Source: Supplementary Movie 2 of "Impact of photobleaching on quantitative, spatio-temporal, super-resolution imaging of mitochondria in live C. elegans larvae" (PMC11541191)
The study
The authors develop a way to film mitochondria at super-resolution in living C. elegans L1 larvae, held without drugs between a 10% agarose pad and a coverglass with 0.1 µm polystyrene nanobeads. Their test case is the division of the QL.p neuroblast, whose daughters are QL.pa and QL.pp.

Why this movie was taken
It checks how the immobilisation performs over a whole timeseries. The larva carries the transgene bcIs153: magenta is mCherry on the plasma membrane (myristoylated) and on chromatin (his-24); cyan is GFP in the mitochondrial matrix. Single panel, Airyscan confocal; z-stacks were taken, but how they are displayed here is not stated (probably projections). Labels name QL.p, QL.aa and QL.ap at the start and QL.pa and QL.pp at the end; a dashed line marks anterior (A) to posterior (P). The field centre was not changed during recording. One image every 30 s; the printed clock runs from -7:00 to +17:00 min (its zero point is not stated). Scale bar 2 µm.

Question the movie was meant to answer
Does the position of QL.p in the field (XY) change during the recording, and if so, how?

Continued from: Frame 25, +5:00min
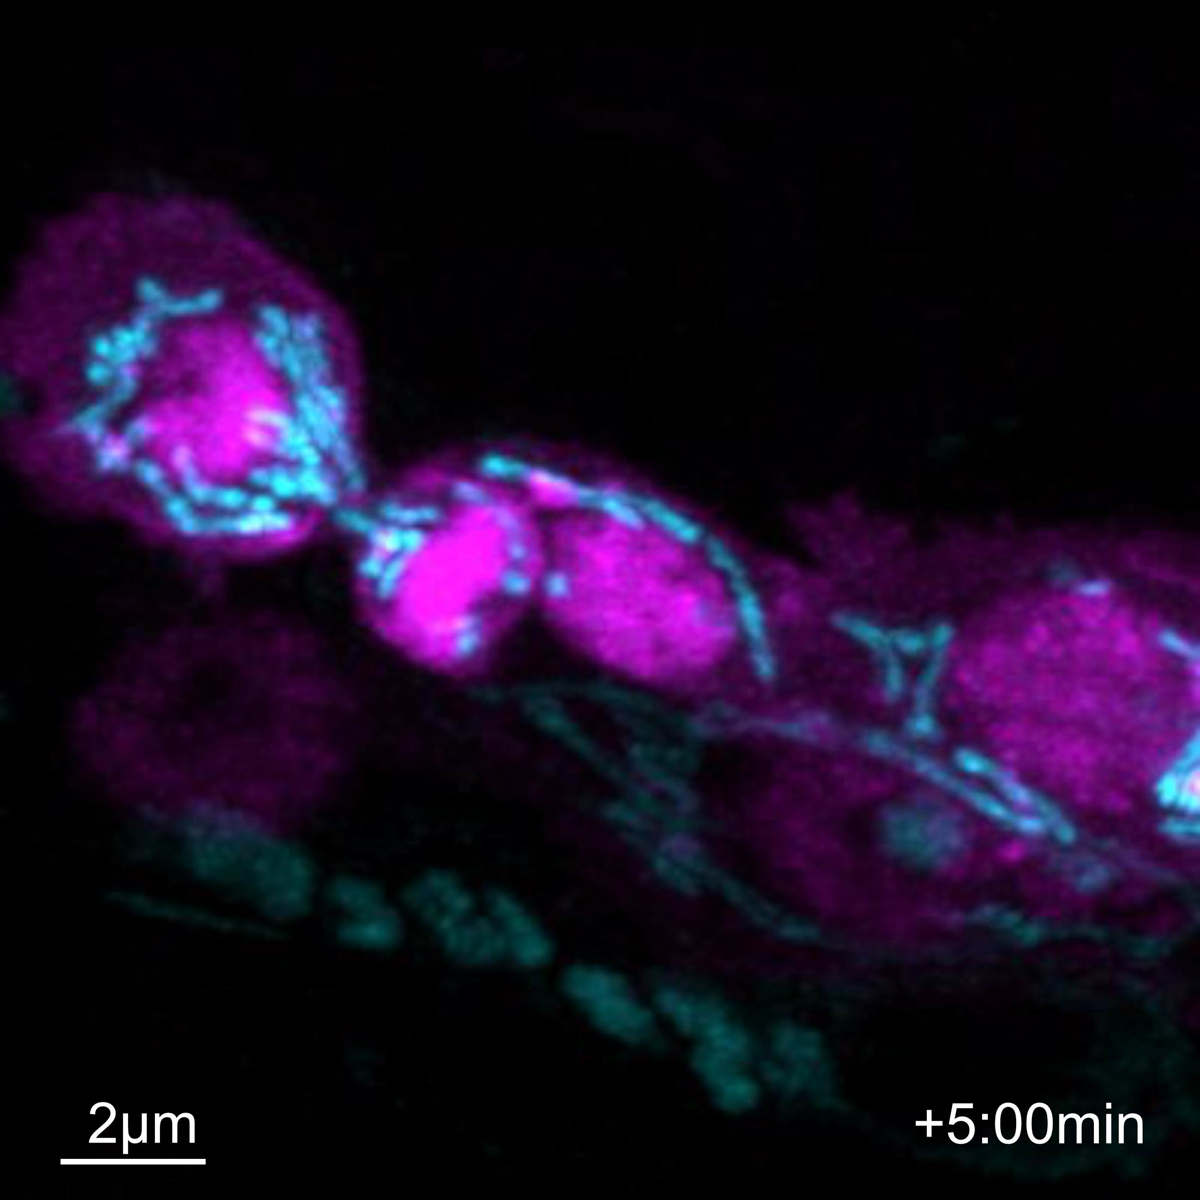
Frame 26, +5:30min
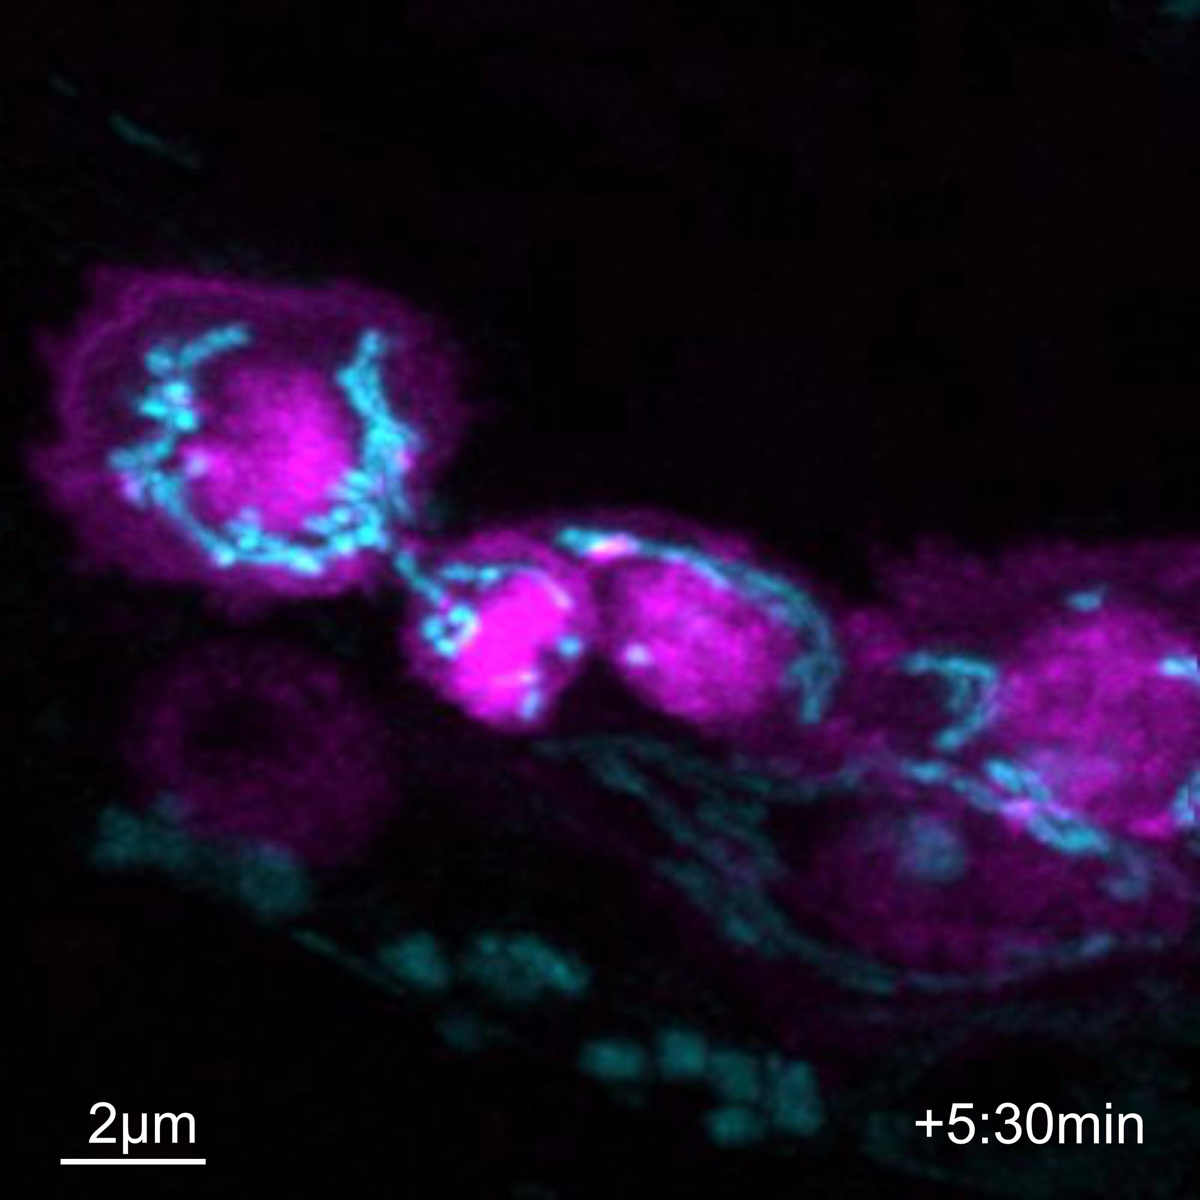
QL.pa and QL.pp are still joined late in cytokinesis. One thin matrix-GFP strand still threads the neck, now ending beside a small mitochondrial ring in QL.pp where a cluster of short pieces lay before. A mitochondrion may be caught in the intercellular bridge, so abscission is probably incomplete, though projection could join two separate ends. Chromatin spacing holds near 4 µm, supporting the end of spindle elongation. QL.pa's chromatin looks softer and more even, consistent with continued decondensation, while QL.pp's stays compact.

The larva swung back posteriorly and sideways, carrying both daughters and QL.aa about 1 µm and the epidermal nucleus below QL.ap similarly, but the one beneath the daughters only about 0.6 µm; this unequal movement again suggests bending or rolling. With it, QL.pa's spiky skirt reappears on its posterior side and its parallel mitochondria look like a narrower bundle. This rapid return favours a changed view over the posterior retraction I considered earlier, although fast actin-driven regrowth remains possible.

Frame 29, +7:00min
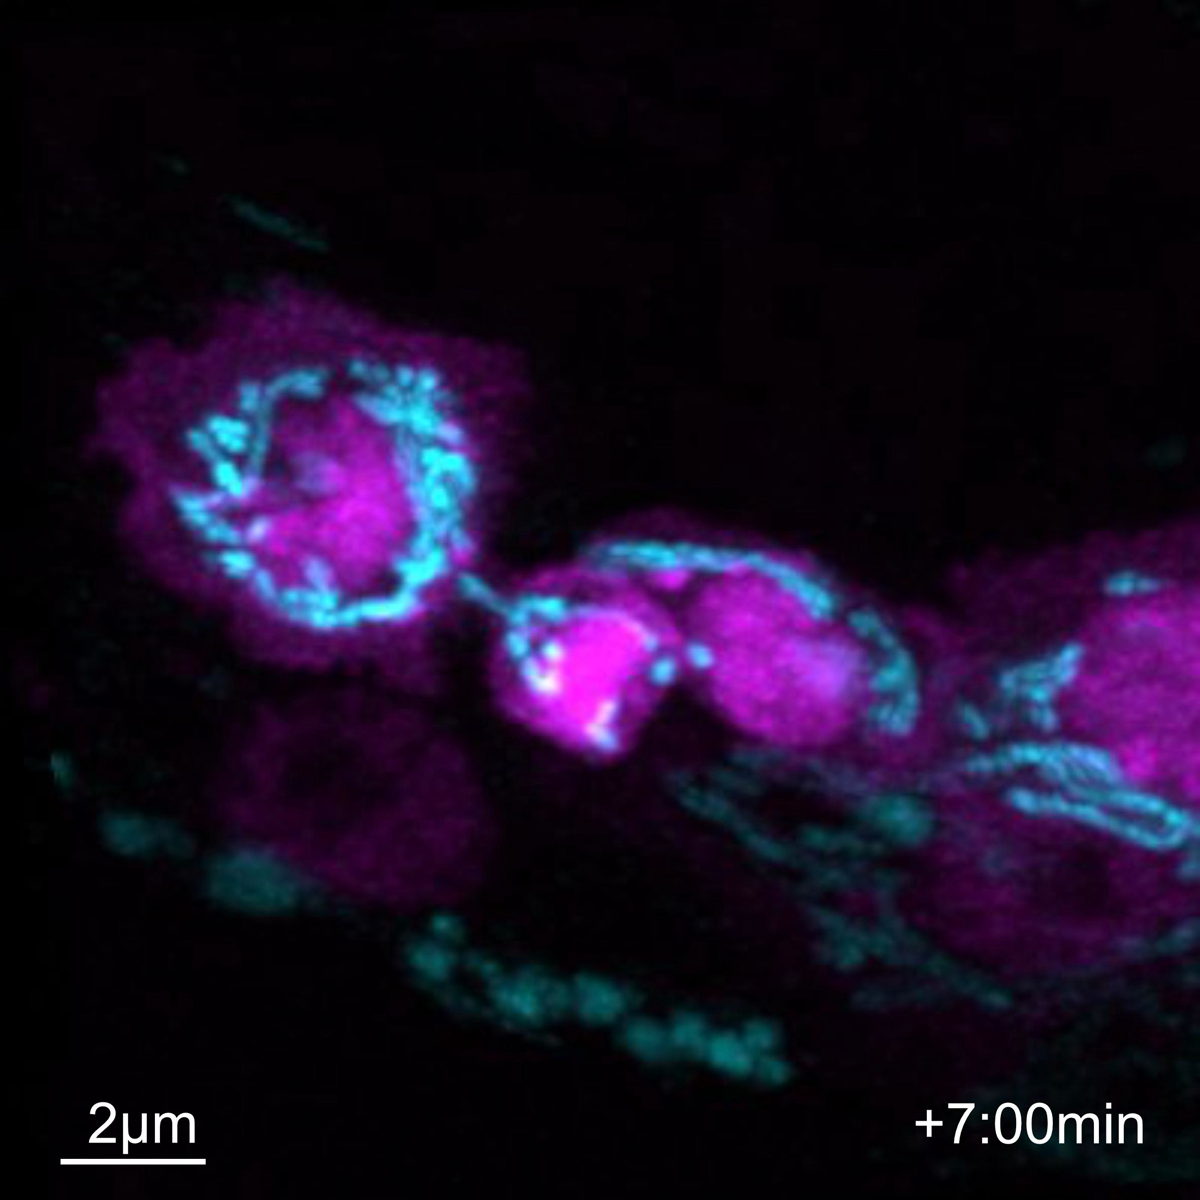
QL.pa and QL.pp are completing the partition of their mitochondria. The matrix-GFP strand in the neck still projects from QL.pp, but from +6:00 a small gap appears to separate it from QL.pa's network, so it now probably belongs to QL.pp. Matrix continuity therefore seems lost, though the bridge membrane is too faint to show abscission. The small ring in QL.pp again reads as a cluster of short pieces, through fission or a changed view.

QL.pa's HIS-24::mCherry becomes patchier, with paler clefts, while QL.pp's stays compact and bright; QL.pa is probably decondensing its chromatin faster as its nucleus re-forms. Its mitochondria nearly encircle that nucleus, but the remaining gap narrows only during the final body slip, so tilt may contribute. Its protrusive skirt persists.

The larva was almost still until +6:30, then slipped about 1.3 µm, mainly posteriorly. Both daughters, QL.aa and the epidermal nucleus moved similarly, and the daughters' chromatin spacing stayed just over 4 µm, indicating body movement rather than migration.

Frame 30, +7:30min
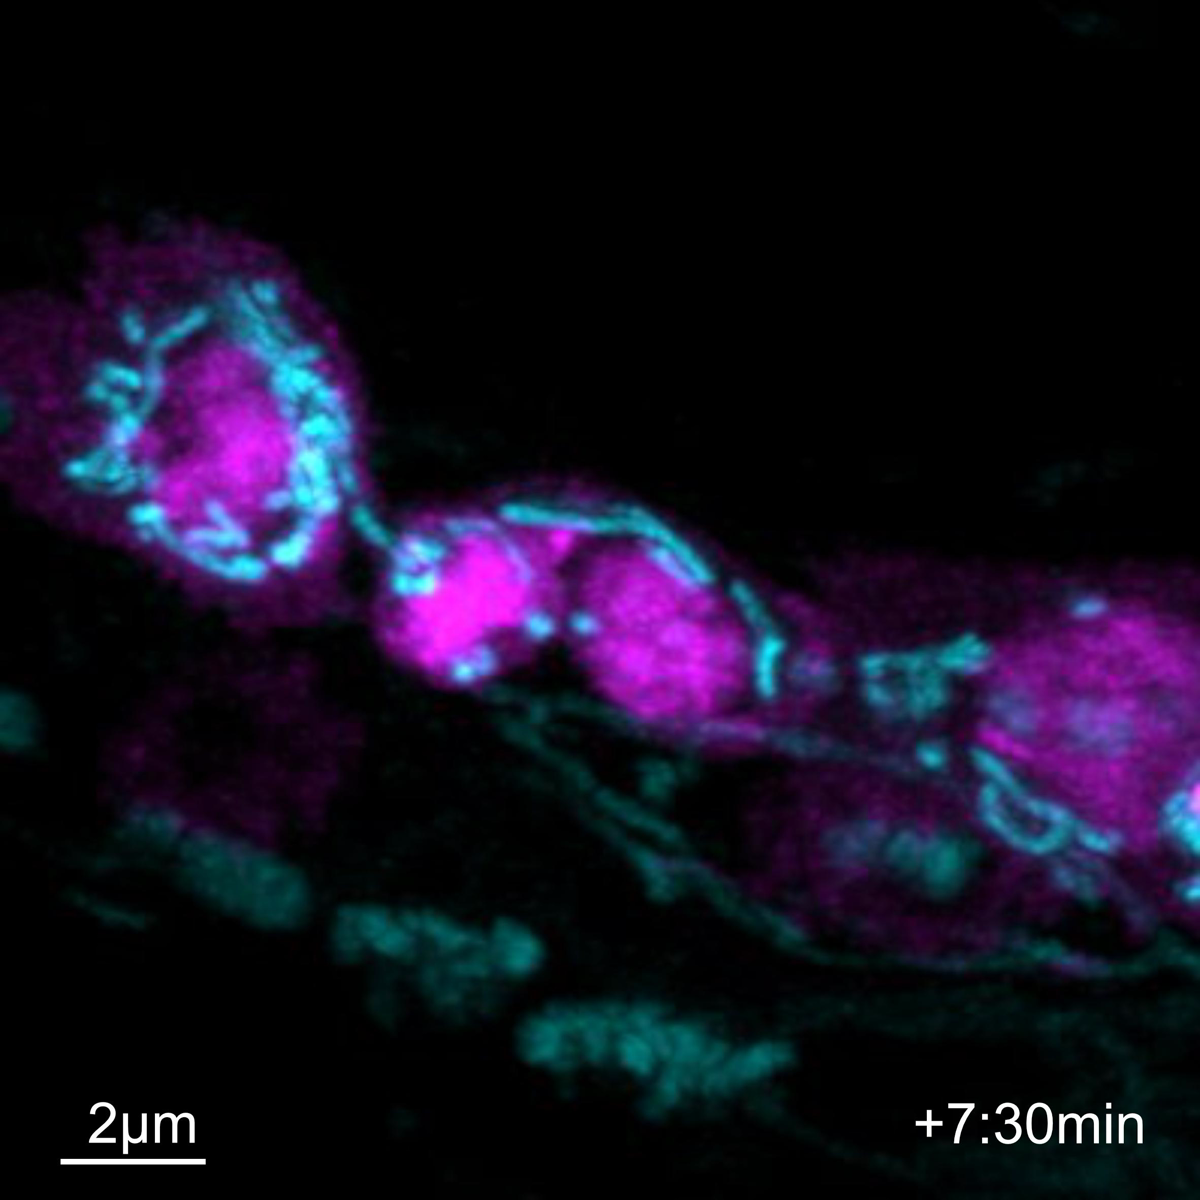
The larva slips anteriorly again, carrying QL.pa about 1.7 µm and QL.pp about 2 µm in 30 s. QL.aa and the epidermal nucleus beneath QL.pa move about 1.6–1.7 µm the same way, so this is body movement; it more than reverses the preceding posterior slip. The daughters' chromatin stays about 4 µm apart.

QL.pa now appears tapered toward the neck, with little skirt on its posterior side. The skirt also thinned there during the anterior slip at +5:00 and returned with the rebound, so the larva is probably rolling and changing the view. That could also explain why QL.pp's neck-side mitochondria look like a small ring again.

The matrix-GFP strand from QL.pp now nearly meets a thin mitochondrion along QL.pa's posterior face. My +7:00 conclusion that matrix continuity was lost is therefore too firm: a mitochondrion may still span the bridge, or two ends may overlap in projection. QL.pa's chromatin stays softer than QL.pp's.

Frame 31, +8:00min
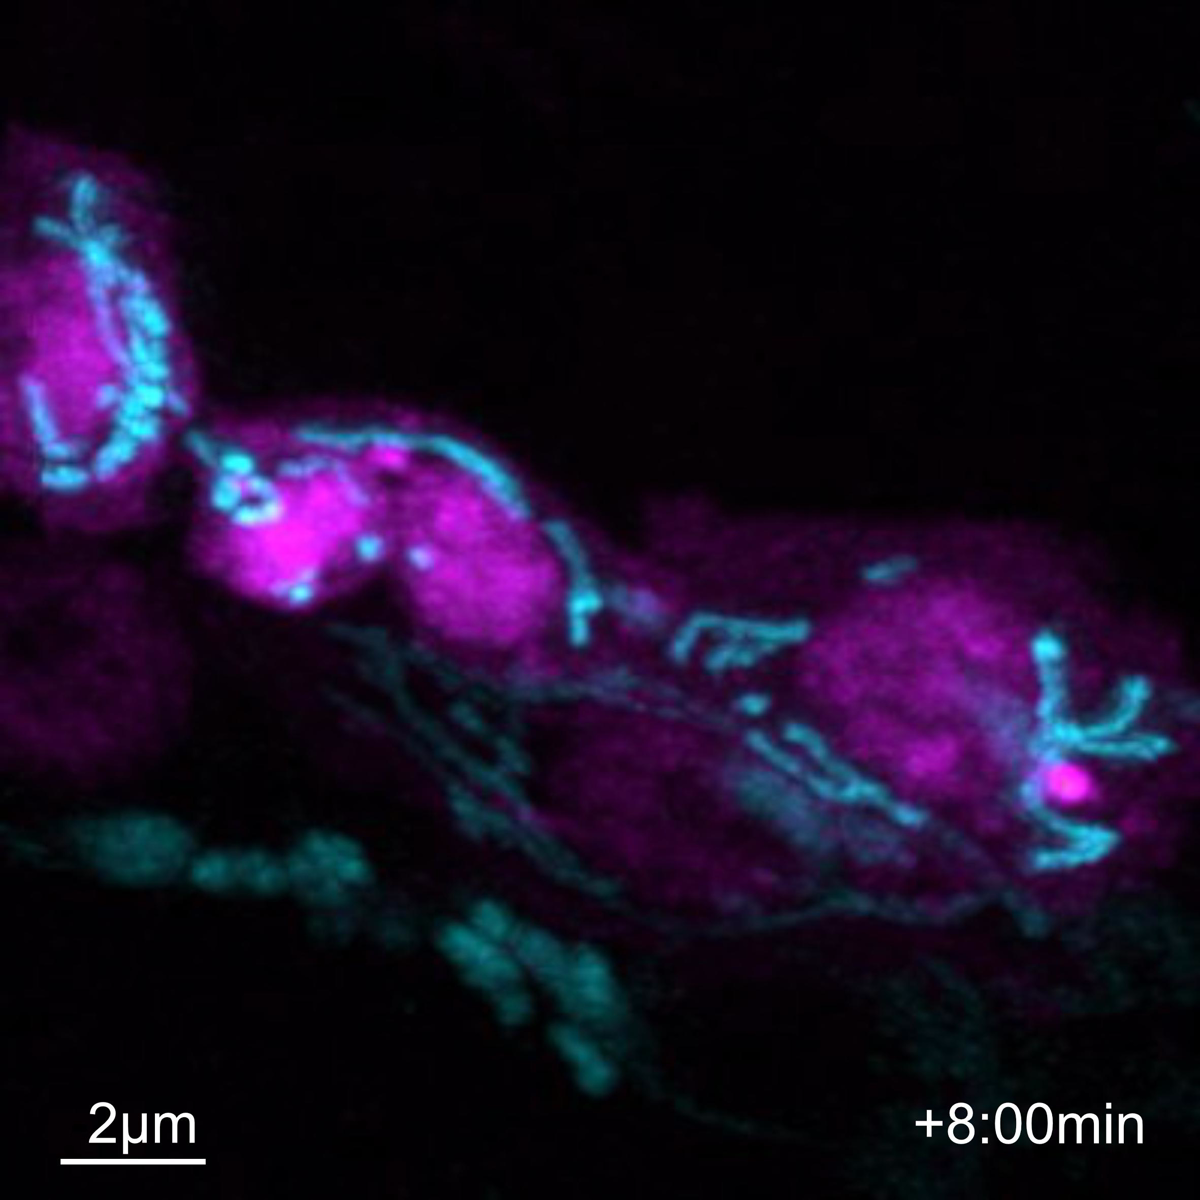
The larva continues its anterior slip and speeds up: QL.pp, QL.aa, QL.ap and the epidermal nuclei all travel about 2.5–3 µm in 30 s, bringing the excursion to more than 4 µm in one minute. Such uniform travel means the body moved, not the Q-lineage cells; sustained muscle contraction or slip against the agarose could both do this. QL.pa is now partly out of the field, so its chromatin and anterior mitochondria cannot be judged.

QL.pa's mitochondria stack as short pieces along its neck-facing side, and a small spur points toward QL.pp's strand, but a gap of roughly 0.4 µm separates them. This again favours divided matrix, though abscission remains unproven. QL.pp's neck-side mitochondria now form a clear ring, so a real loop seems likelier than a chance alignment.

The slip also brings the posterior side of QL.ap back into the field, with a compact, intense mCherry body amid branched mitochondria. Intense mCherry bodies, sometimes drawn out as streaks, already lay beside this nucleus between -5:00 and +3:00. Their changing shapes and place outside the nucleus suggest mCherry in endolysosomes rather than condensed chromatin.

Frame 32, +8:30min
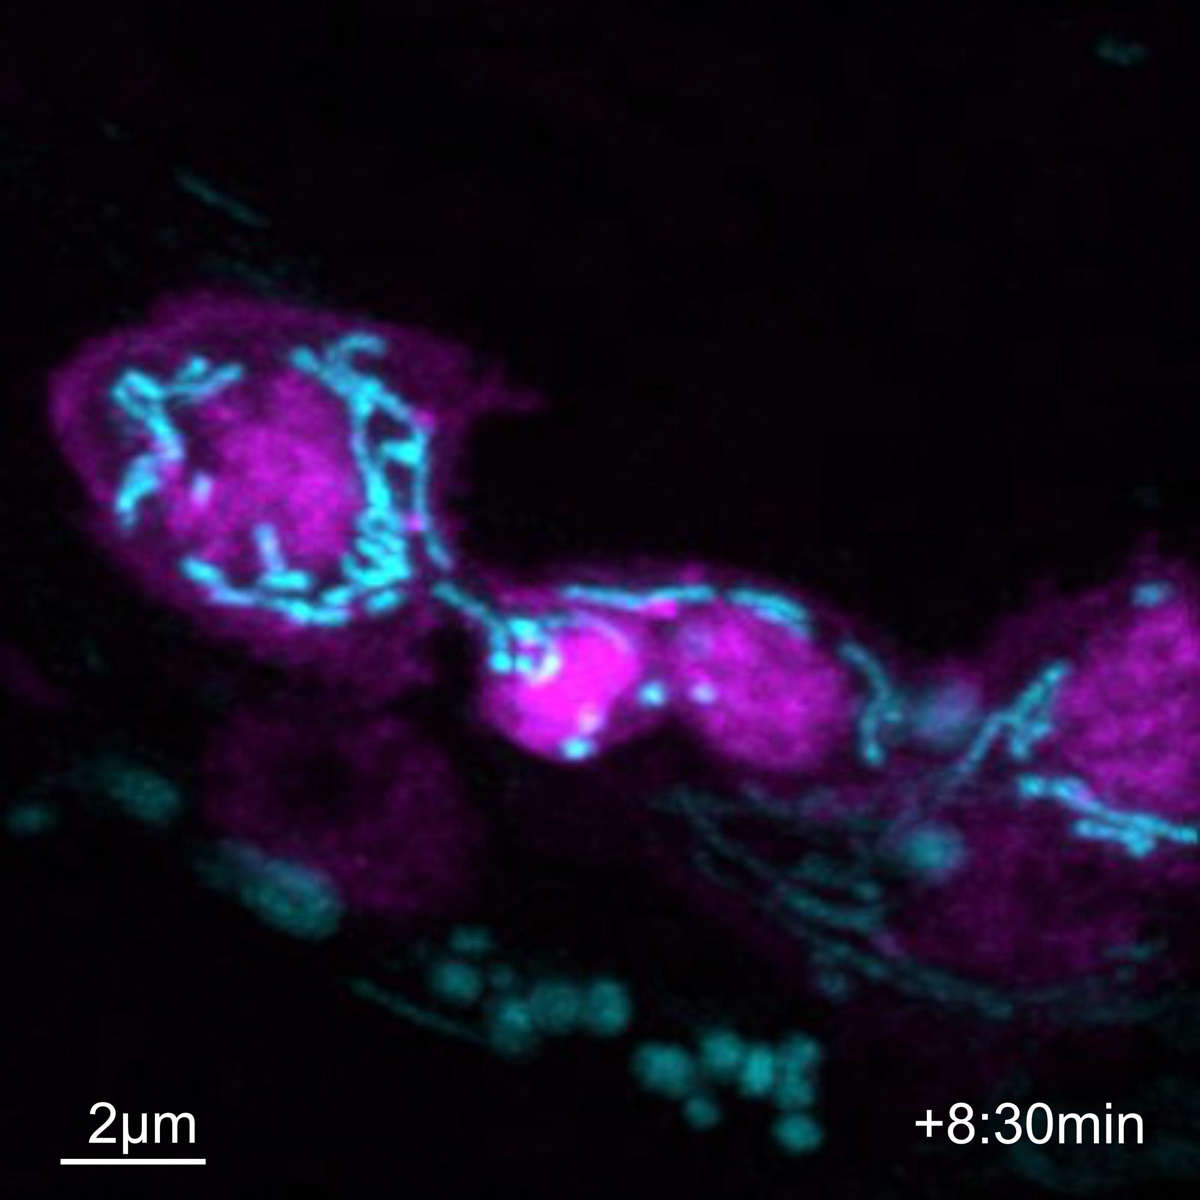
The larva rebounded posteriorly with a sideways component, carrying QL.pp and QL.aa about 4.3 µm in 30 s, the largest step so far. This roughly cancels the minute-long anterior excursion. The epidermal nucleus beneath the daughters moved about as far the same way, so this is body movement, favouring contraction and relaxation over irreversible slippage.

QL.pa, back in the field, has a large, pale, mottled HIS-24::mCherry region while QL.pp's remains compact and bright, supporting faster nuclear re-formation in QL.pa. Chromatin spacing now looks nearer 5 µm, but a tilt change could cause this. QL.pa's mitochondria lie around much of its nucleus; the stack facing the neck opens into a ladder with a thin side strand. That strand points toward QL.pp's, but their tips remain offset across a small gap, again favouring divided matrix without proving abscission.

QL.pa's posterior skirt and a spike reappear with the rebound, consistent with rolling. QL.pp's neck-side ring is still recognisable beside a separate short piece, even after this large change in position, so a real mitochondrial loop is plausible though not proven.

